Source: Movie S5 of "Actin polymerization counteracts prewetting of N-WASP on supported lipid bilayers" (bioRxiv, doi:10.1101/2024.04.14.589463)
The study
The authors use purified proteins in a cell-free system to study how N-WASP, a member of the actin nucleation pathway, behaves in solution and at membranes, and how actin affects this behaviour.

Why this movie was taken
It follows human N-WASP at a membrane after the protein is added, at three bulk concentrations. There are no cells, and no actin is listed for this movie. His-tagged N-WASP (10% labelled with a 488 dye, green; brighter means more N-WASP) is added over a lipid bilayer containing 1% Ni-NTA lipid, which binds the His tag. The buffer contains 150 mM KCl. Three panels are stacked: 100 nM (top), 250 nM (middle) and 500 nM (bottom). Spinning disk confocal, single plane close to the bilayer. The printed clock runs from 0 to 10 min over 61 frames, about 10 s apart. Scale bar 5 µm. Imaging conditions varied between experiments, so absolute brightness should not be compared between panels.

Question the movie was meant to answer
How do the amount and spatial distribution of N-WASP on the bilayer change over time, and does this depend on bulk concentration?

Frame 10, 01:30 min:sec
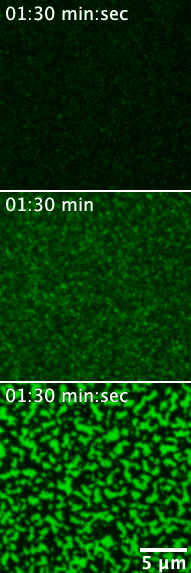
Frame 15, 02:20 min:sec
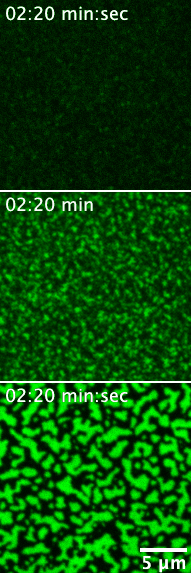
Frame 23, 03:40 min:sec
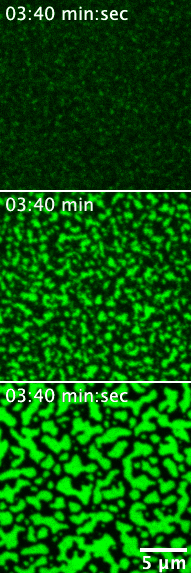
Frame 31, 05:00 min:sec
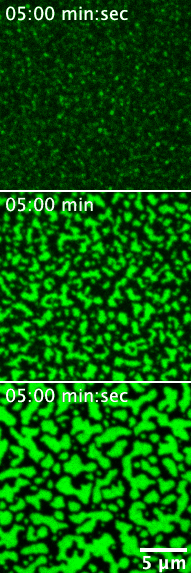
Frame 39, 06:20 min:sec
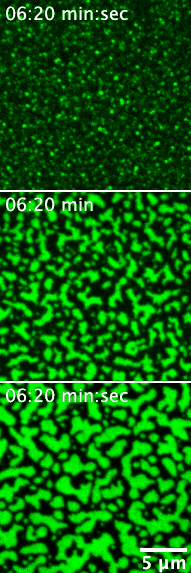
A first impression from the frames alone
Gaps stay nearly empty of N-WASP despite protein in solution, and the two bilayers level off at different coverage. Seen: the first even layer brightens, then the gaps darken as domains grow and do not refill for minutes. Dense regions end near 37% of the bilayer at 250 nM and 50% at 500 nM (earlier note), although both bilayers contain 1% nickel lipid. Known: nickel lipids are mobile in a fluid bilayer, and free ones should keep binding His tags. Inference: either the domains collect the nickel lipids and strip the gaps of docking sites, or the solution above is depleted. If nickel supply alone set the endpoint, total bound protein should match at both concentrations, so unequal coverage suggests bulk depletion, unequal dense-phase density, or arrest before saturation. Gaps falling below their earlier brightness also suggests the sparse layer was supersaturated before clustering.

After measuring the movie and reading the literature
Protein domains drain the membrane between them
On two of three artificial membranes, dense patches of the protein N-WASP grow while the thin protein layer between them loses more than half its brightness and does not refill; a shortage of free docking sites explains this better than a used-up solution, but docking sites were never imaged.

The untested part first: nickel lipid was not imaged and no probe for free docking sites was added, so why the gaps stay dark is inference.

What is seen. N-WASP coats the bilayer evenly, then gathers into domains while the layer between them drains. This is strong in two of three panels: gap signal falls by over 30% in 16 of 16 tiles at 250 nM and 14 of 16 at 500 nM, against 0 of 16 at 100 nM. Mean falls are 62%, 56% and 6%. At 250 nM the gaps darken while domains and total brighten, so bleaching, defocus and display scaling are excluded. Two of three other movies repeat it; in Movie S6 domains gain what gaps lose at constant total. Gaps return roughly to first-frame brightness, not reliably below it. Domain growth is fed mainly from solution: gaps supply 21% at 250 nM and show no net loss at 500 nM when counted from the gap peak. Coverage is 37% and 51%, with the same order at other thresholds.

What it means. Overshoot and drainage are expected of nucleated phase separation, so the reader's supersaturation inference is ordinary. For why binding stops, the reader weighed nickel shortage against an exhausted solution. The authors' estimate is that all sites can take at most 13, 5 or 3% of the applied protein. For the related WSP-1, adding nickel lipid at fixed 100 nM produces full coverage. In my rescaling, doubling protein from 250 to 500 nM raises bound total about 1.4-fold, not two-fold. These favour limited sites. Against the simplest version, totals should then match and do not; the kinetics fit neither simple model, and reversible binding with ordinary coexistence remains open. Each concentration is one recording.

Holes are unlikely because a lipid dye is even and mobile. Slow recovery after bleaching may explain fixed outlines, but arrest alone does not stop new binding in gaps.

What is known. The paper plots the low-intensity peak moving down at 250 nM (Fig. 2e, S11), unequal coverage (S7, S10) and unequal totals (2f, S8b), and argues for saturated sites. It does not, in what I read, say domains strip nickel from gaps. That idea was proposed for another His-tagged protein (PMC10696066) and modelled for mobile tethers (PMC13256346). A clear test remains; the observation is not a discovery.

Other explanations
1. Ordinary coexistence, binding balanced by unbinding, no shortage of sites. Gap drainage alone needs nothing more. A reversible isotherm also gives unequal totals. Not excluded; about 20-25%.

2. Bulk depletion. Against: site estimate 3-13% of bulk, nickel titration at 100 nM, ratio 1.4 not 2. Transient local depletion in unstirred solution could slow loading. About 7%.

3. Arrested domains. For: Fig. S9 recovery after bleaching reaches only about 0.2-0.35 in 5 min at all three N-WASP concentrations, and late outlines hardly change. It could fix shapes and coverage, but does not by itself stop fresh protein binding in gaps. Likely contributes to shape.

4. Unequal dense-phase density. Rescaled cores agree within about 7%, but only under the initial-slope assumption. Not strongly excluded.

5. Bilayer holes. Against: DiI even, half recovery about 15 s in the same system; gaps held protein earlier. Under 3%.

6. Bleaching, focus or display. Against: opposite changes of gap, domain and total. Under 3%.

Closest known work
Nearest: PMC10696066 (opened by keyword). His-RGG on Ni-NTA membranes separates into protein-rich and protein-depleted phases; rich-phase area grows with nickel lipid, and the authors propose nickel-lipid enrichment there while saying their data cannot distinguish mechanisms. Same proposal and same kind of anchor; different protein, freestanding membrane, 5-25% nickel lipid. Left as new: only the time course of gap overshoot and drainage for N-WASP, which the source already plots as histograms.

PMC11648614 (published source; opened by keyword): same data; reports exchange between condensed, adsorbed and bulk phases.

PMC13256346 (opened in part): theory of mobile tethers enriching at condensates; same principle, no experiment on this system.

PMC4238058 (opened by keyword): nephrin/Nck/N-WASP phase separation on bilayers; no gap-density result retrieved with my keywords.

PMC11324514 and PMC13597086: seen in search only.

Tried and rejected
'About 40% of domain growth comes from gaps' withdrawn as a headline: from the gap peak it is 21% at 250 nM and no net transfer at 500 nM.
'Gaps end below their first-frame level' withdrawn: 3 of 16 and 10 of 16 tiles.
Single-exponential time constants 445, 102, 76 s fit neither constant tau nor 1/c; the 100 nM endpoint is extrapolated.
Final gap brightness as a gauge of bulk depletion rejected: offset and start delay unknown.
Movie S7 rejected as a test: whole field dims.
Extra layering at 500 nM is not an obvious cause of its larger total: layer index falls with concentration.

